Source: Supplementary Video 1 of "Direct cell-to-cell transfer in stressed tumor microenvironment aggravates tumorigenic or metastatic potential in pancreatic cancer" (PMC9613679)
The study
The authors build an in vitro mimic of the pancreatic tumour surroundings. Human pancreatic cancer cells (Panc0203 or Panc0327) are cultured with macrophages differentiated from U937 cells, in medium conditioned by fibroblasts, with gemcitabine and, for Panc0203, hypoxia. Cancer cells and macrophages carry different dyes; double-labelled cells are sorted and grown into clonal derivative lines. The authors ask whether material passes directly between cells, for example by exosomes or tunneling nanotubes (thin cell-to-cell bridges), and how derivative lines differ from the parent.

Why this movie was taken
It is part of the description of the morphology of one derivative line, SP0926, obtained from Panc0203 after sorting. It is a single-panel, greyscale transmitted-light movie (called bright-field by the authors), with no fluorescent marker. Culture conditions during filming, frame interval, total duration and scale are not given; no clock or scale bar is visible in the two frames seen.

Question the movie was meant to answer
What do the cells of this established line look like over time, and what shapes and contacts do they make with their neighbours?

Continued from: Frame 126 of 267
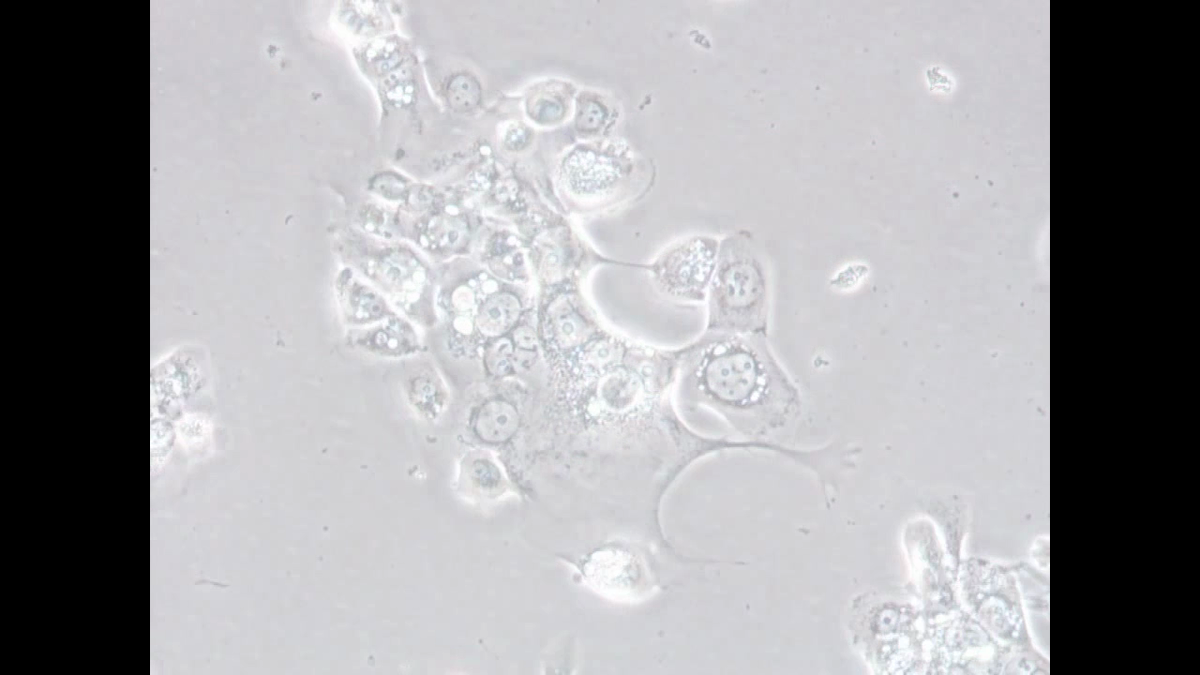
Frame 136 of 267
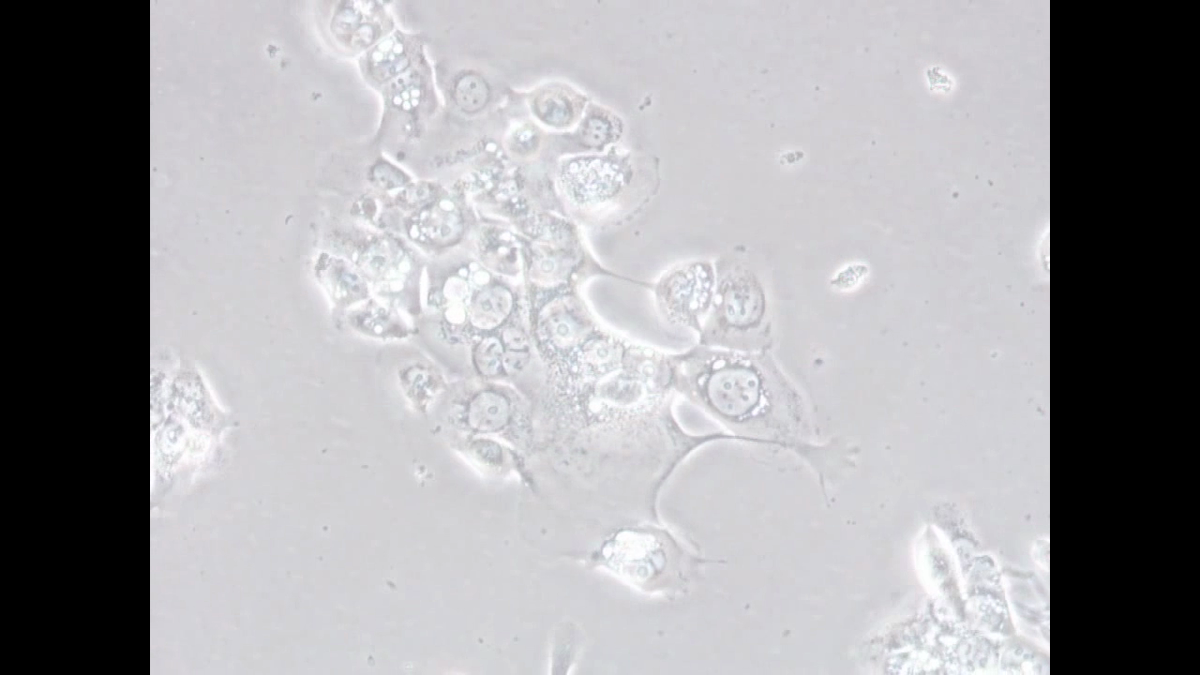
The vesicle-filled SP0926 cell below the giant cell ends its contraction and gradually flattens again. Its nucleus, with a nucleolus, reappears beside large refractile bodies, which argues against the mitotic rounding or lasting injury I had left open. As it respreads toward the giant cell, the lower end of the concave cord comes to rest on its upper margin from about mid-interval. This looks like a new adhesive contact, though overlap is possible and no transfer is shown.

The giant cell and droplet-ringed cell close much of the space between their nuclear regions, leaving a small oval opening by the end, probably as adhesion spreads along their facing edges. The crescent above narrows too, while the newcomer's bridge tilts and broadens at its bases.

At the lower margin, a small cell steadily elongates and presses against its neighbour. In the main cluster, a bright slit appears at one border, suggesting local junction loosening. The lodged cell, round for about 60 frames, lengthens into a scalloped oval only in the last two, which could be deformation or the start of its division.

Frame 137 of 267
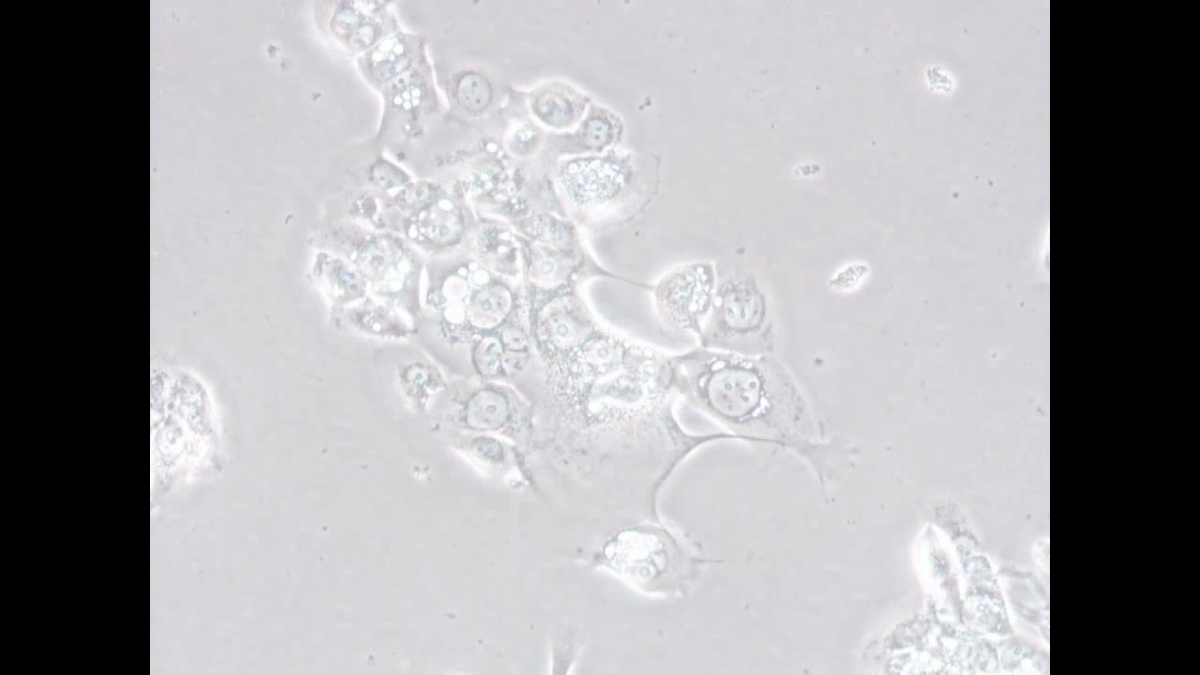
The vacuole-rich SP0926 group beyond the main cluster pulls in the corner it had extended toward that cluster. In one step its straight, taut margin and pointed lamella give way to a smooth, convex edge, and the thin skirt near the tip shrinks. Loss of an adhesion at that corner, followed by actomyosin recoil, is the likeliest explanation, since the group's granules and nucleus remain in place and no blebbing suggests death. The two groups were not visibly bridged there, so no contact was broken.

Elsewhere the main cluster's arrangement holds. The bright slit between its vacuolated cells persists, so that opening is more than a momentary flicker. The giant cell's grouped nuclei, the small oval opening beside the droplet-ringed cell and the newcomer's thread all remain. The cell lodged beneath the giant cell's nuclei stretches further from a sphere toward a long oval, with no cleft yet. The concave cord still meets the respread lower cell's margin, consistent with continuing attachment, though overlap remains possible. No completed division, fusion or transfer is visible.

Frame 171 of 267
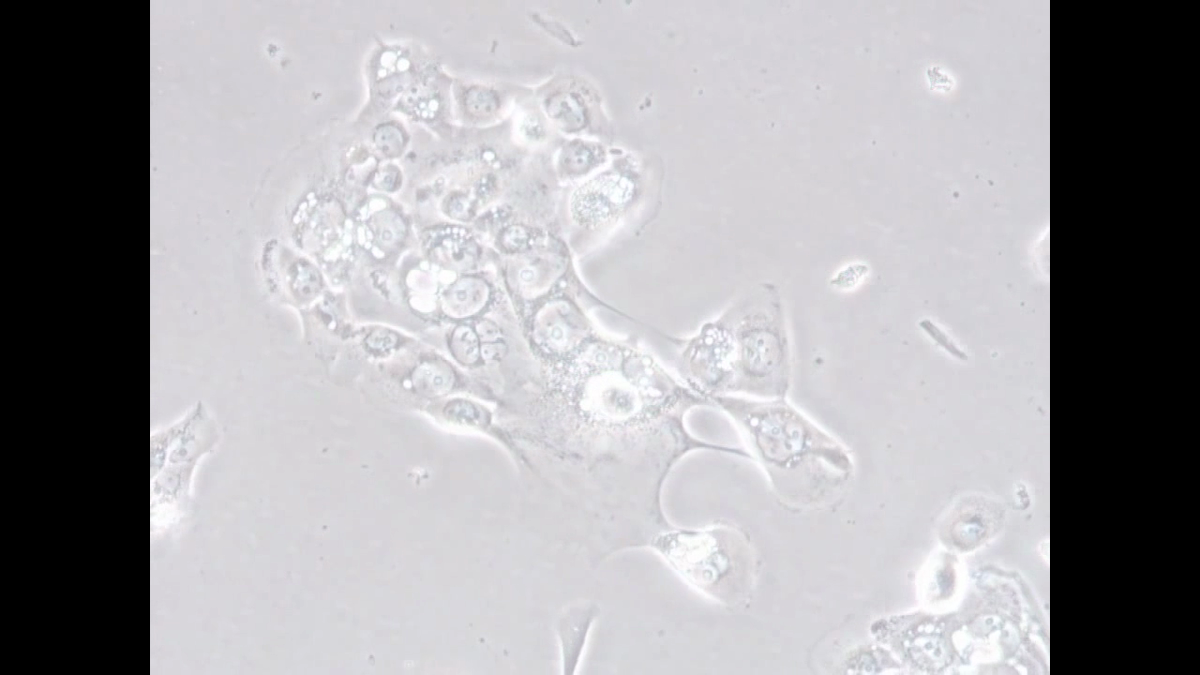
The cell lodged beneath SP0926's giant nuclei probably divides. Between about 137 and 142 it lengthens and a bright cleft cuts it into two dark-centred bodies, each with its own rim. They then press together in one widening halo, and at the end their dark centres overlap. Prolonged rounding followed by this split fits a late mitosis; fragmentation of a dying cell could look similar, and without a marker enclosure remains unproven.

The main cluster flattens outward while outlying cells are drawn in. The vacuole-rich upper cells shift toward it, then late in the interval lose their link to cells beyond the field and pack against the upper chain, probably by contractile recoil. Lower-margin cells line up along a smoother edge, and the bright slit is no longer evident, so that loosening was reversible.

The newcomer closes the crescent to a slit as its bridge shortens. The droplet-ringed cell trades its branched processes for a rounded, ruffled lamella. The lower cell, still touching the cord, spreads a broad front away from it, while a faint arc at its rear probably marks the giant cell's own lamella edge.

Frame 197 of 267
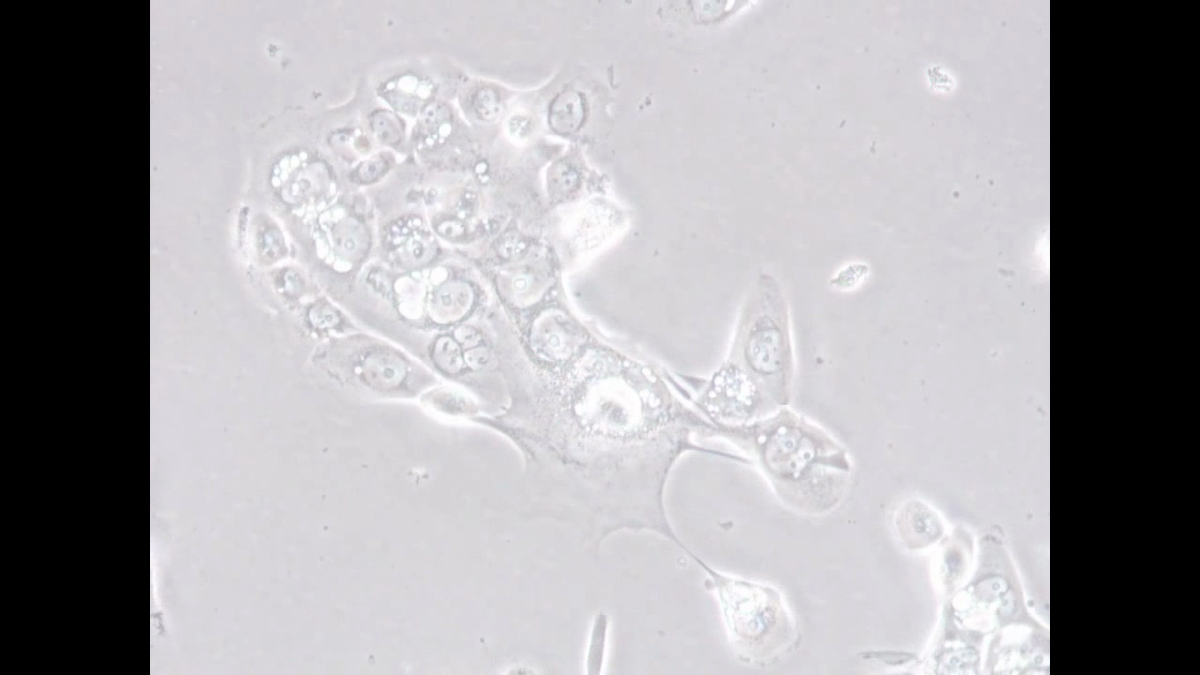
The vesicle-filled SP0926 cell below the giant cell crawls away without breaking its contact, which steadily draws out from a broad join into a thin thread with a small bead near its base. The cell becomes a teardrop with its front leading, so this looks like an elastic tether pulled from an existing adhesion. Cells that move apart can also form nanotubes in this way in other cultures, so open continuity is untested here; no transfer is visible. The giant cell's lamella edge stays behind as a faint arc joined to the cord.

The oval opening beside the droplet-ringed cell collapses to a slit, consistent with spreading adhesion.

The vesicle-rich cell on the cluster's inner flank loses its broad lamella early, then thickens into a bright, angular body hiding its nucleus; contraction is likeliest, though early mitosis or injury remains possible. Across the cluster, vacuolated cells shift outward and marginal cells string into a chain, so the sheet keeps spreading. On the giant cell, the lodged pair shows two dark centres again, closely apposed in their shared bright halo.

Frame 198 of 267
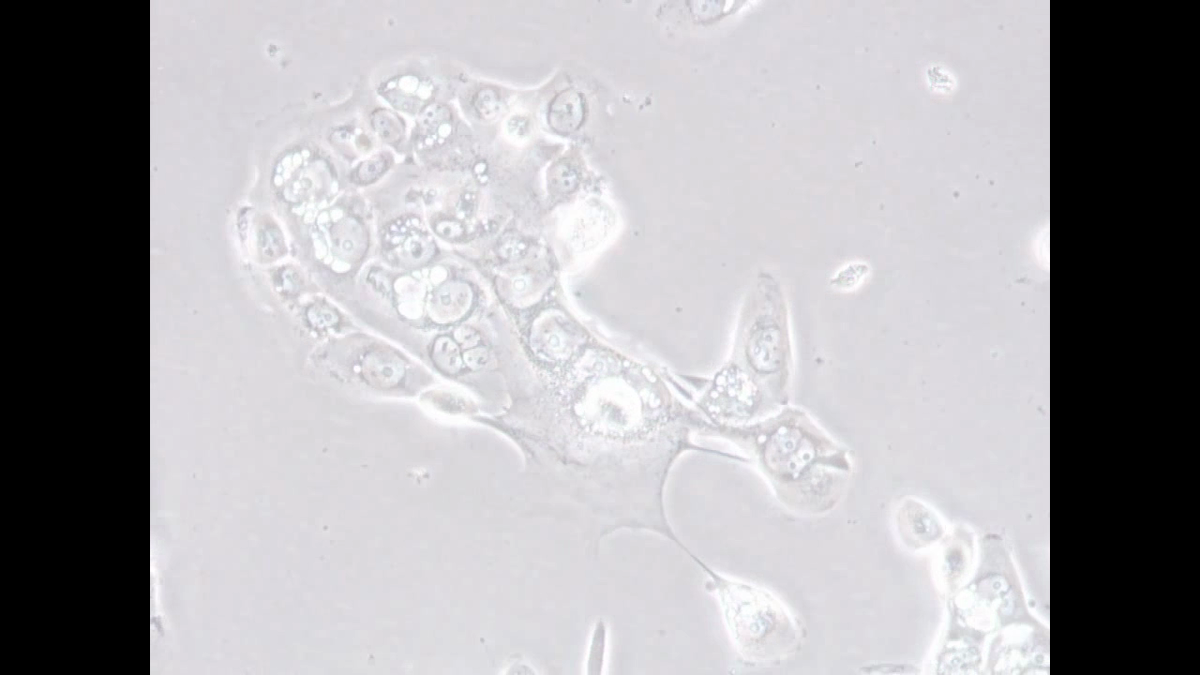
The vesicle-filled SP0926 cell on the cluster's inner flank keeps contracting: in this single step it draws in the pointed corner it held toward open dish and becomes a rounder, bright, thick body. Release of an adhesion at that corner followed by cortical actomyosin recoil is the likeliest cause. Its speckled contents persist and no blebs appear, giving little support for death, while early mitosis stays possible because no nucleus or chromosomes can be resolved. It still abuts its cluster neighbours.

On the giant cell, the lodged pair keeps its place, the two dark centres overlapping in one bright halo. The grouped nuclei beside it and the neighbour's three-part nuclear clump hold still.

The lower cell remains on its thin tether with the bead at its base, so that link outlasts the step. At the cluster's outer flank, the thin lamellar margin pulls in slightly while a marginal cell there looks thicker-edged. No transfer is visible.

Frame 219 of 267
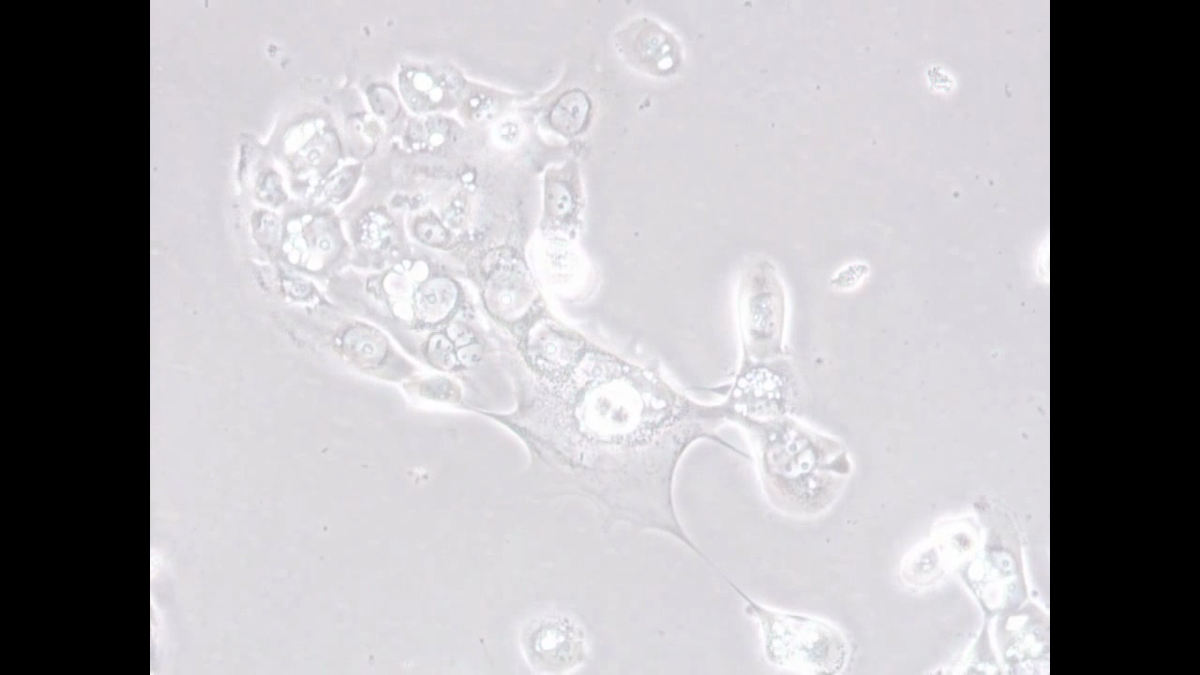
SP0926 cells exchange neighbours inside the cluster while outlying cells pull free or contract. At the cluster's outer flank, two vacuole-laden cells that abutted separate gradually, and a small cell moves into the space between them. This is cell intercalation, probably through junction remodelling under tension. The upper one's refractile bodies become fewer and larger near the end, suggesting coalescence, although rotation could mimic it.

The bright inner-flank cell compacts into a smooth oval early and stays undivided, its speckled contents intact. Such persistence weakens the mitosis reading and favours sustained contraction, while its upper neighbour stretches taut beside it.

The lower cell crawls further on a longer, straighter thread whose bead persists, supporting an elastic tether. The giant cell's faint lamellar arc meanwhile pulls back into a scalloped edge. Its lodged pair moves apart within the halo until two distinct dark centres lie side by side, which agrees with two daughters rather than one lobed body.

Beyond the cluster, a vacuolated cell entering the field loses its trailing process late and rounds. No transfer is visible.

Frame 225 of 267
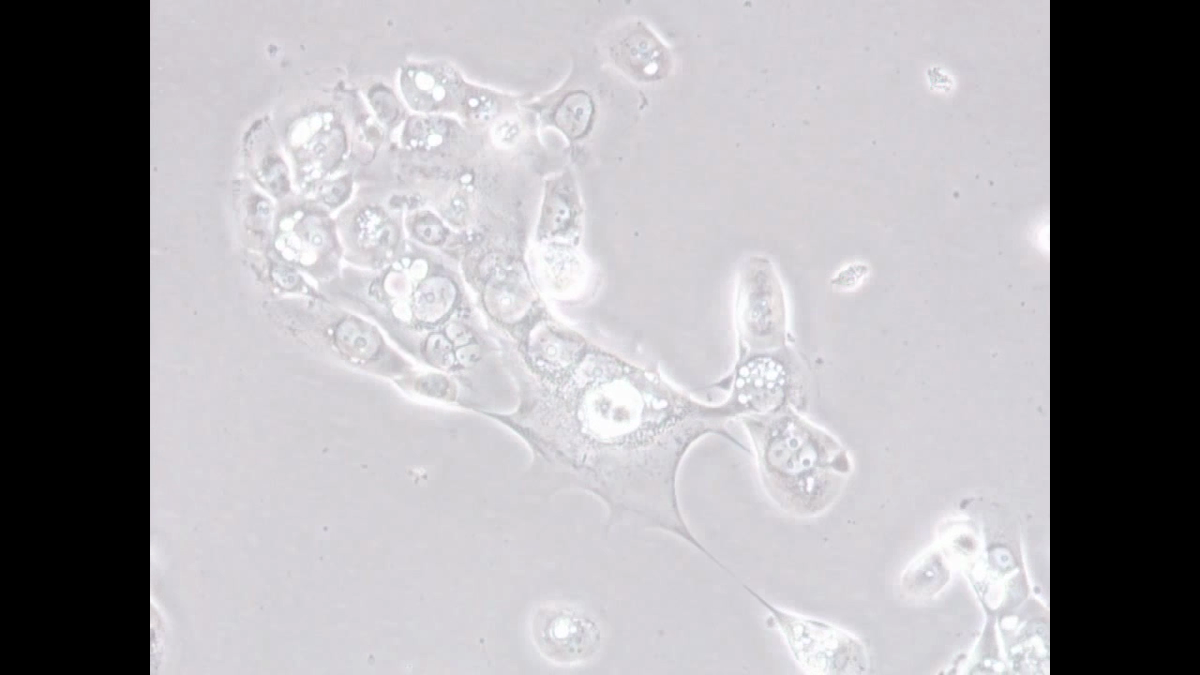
SP0926 cells are tightening contacts inside the cluster while rounded outlying cells spread back onto the dish. At the outer flank, the finely granular cell and its vacuolated neighbour gain a crisp, nearly continuous border by about mid-interval and keep it, probably as their edges meet and junctional tension rises around the intercalated small cell. On the inner flank, the stretched cell below the upper chain gains a smooth, rounded, clear protrusion in the gap beneath the chain's end cell late in the interval. It could be a bleb or a small lamella, and a lasting contact is not shown.

The cell that entered the field beyond the cluster flattens and becomes angular, so its rounding was reversible. A bright, elongated cell in the far group also dims and reveals its nucleus, fitting respreading.

The giant cell's scalloped margin retracts into a deeper bay between anchored points, while the lower cell pulls further away on its still-intact, beaded tether. The lodged pair keeps its two dark centres in one bright halo, and no transfer is visible.

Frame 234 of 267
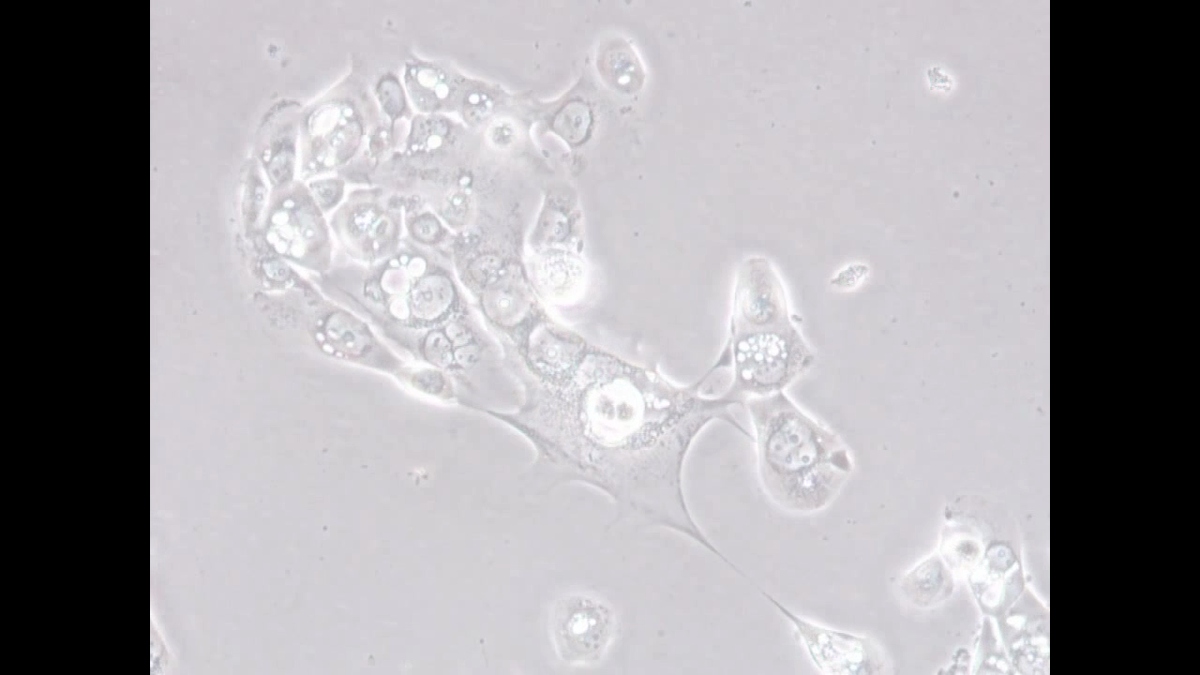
SP0926's main cluster draws together, probably because actomyosin tension increasingly outweighs spreading. Its outer-flank cells gain straighter, brighter borders from about mid-interval. The droplet-bearing lower-margin cell pulls back its thin lamella, leaving dark granular residue that could be adhesive remnants. Beyond the upper chain, a lone cell crawls in and becomes oval beside the tip of the chain's curved process; they appear to touch at the end, but adhesion is not established.

On the inner flank, the clear protrusion shrinks and the stretched cell shortens away from the chain, so no lasting contact formed. The bright cell beneath dims late and exposes more of its speckled interior, suggesting early flattening and further weakening the mitosis reading.

The vesicle-filled middle cell of the trio shifts toward its compacting upper neighbour, stretching its neck to the lower cell and its bridge to the giant cell. The departing cell's tether lengthens and grows faint midway but can still be traced to both ends, with its bead still beside that cell's tip. The lodged pair on the giant cell keeps two dark centres.

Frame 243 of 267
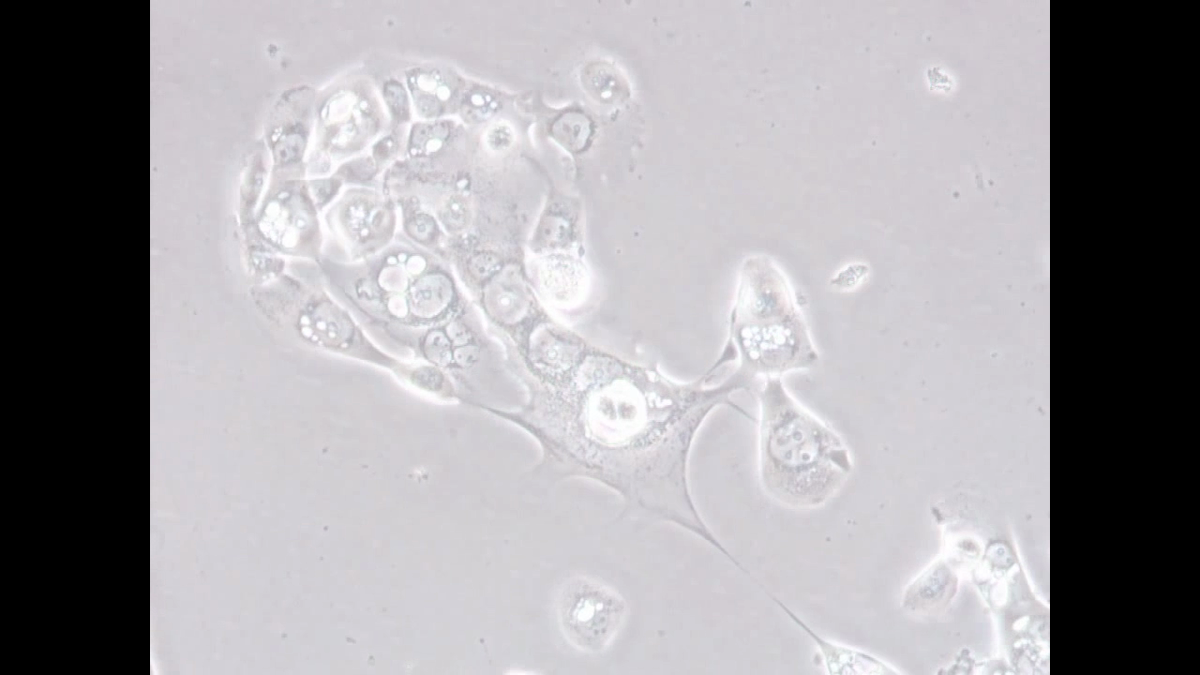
SP0926's main cluster keeps compacting, and its outline becomes smooth and domed. The upper vacuolated cell draws in its outward point and turns angular late in the interval, while the granular cell below gains a crisp polygonal border. Both changes fit rising actomyosin tension pulling through junctions. The lower-margin droplet-bearing cell instead crawls toward the outer flank, stretching its rear into a tail and advancing a faint lamella over its earlier residue, so that withdrawal was reversible.

On the inner flank, the stretched cell and the chain's end cell now appear connected by a thin sheet, probably renewed lamellar contact, though overlap is possible. The lone oval cell moves closer to the same end cell.

In the trio, the middle cell compacts against its upper neighbour, drawing the lower cell's neck into a narrow flask. The departing cell crawls on at the end of its still longer tether, which remains unbroken. The lodged pair keeps two dark centres within one halo on the giant cell, and no transfer is visible.

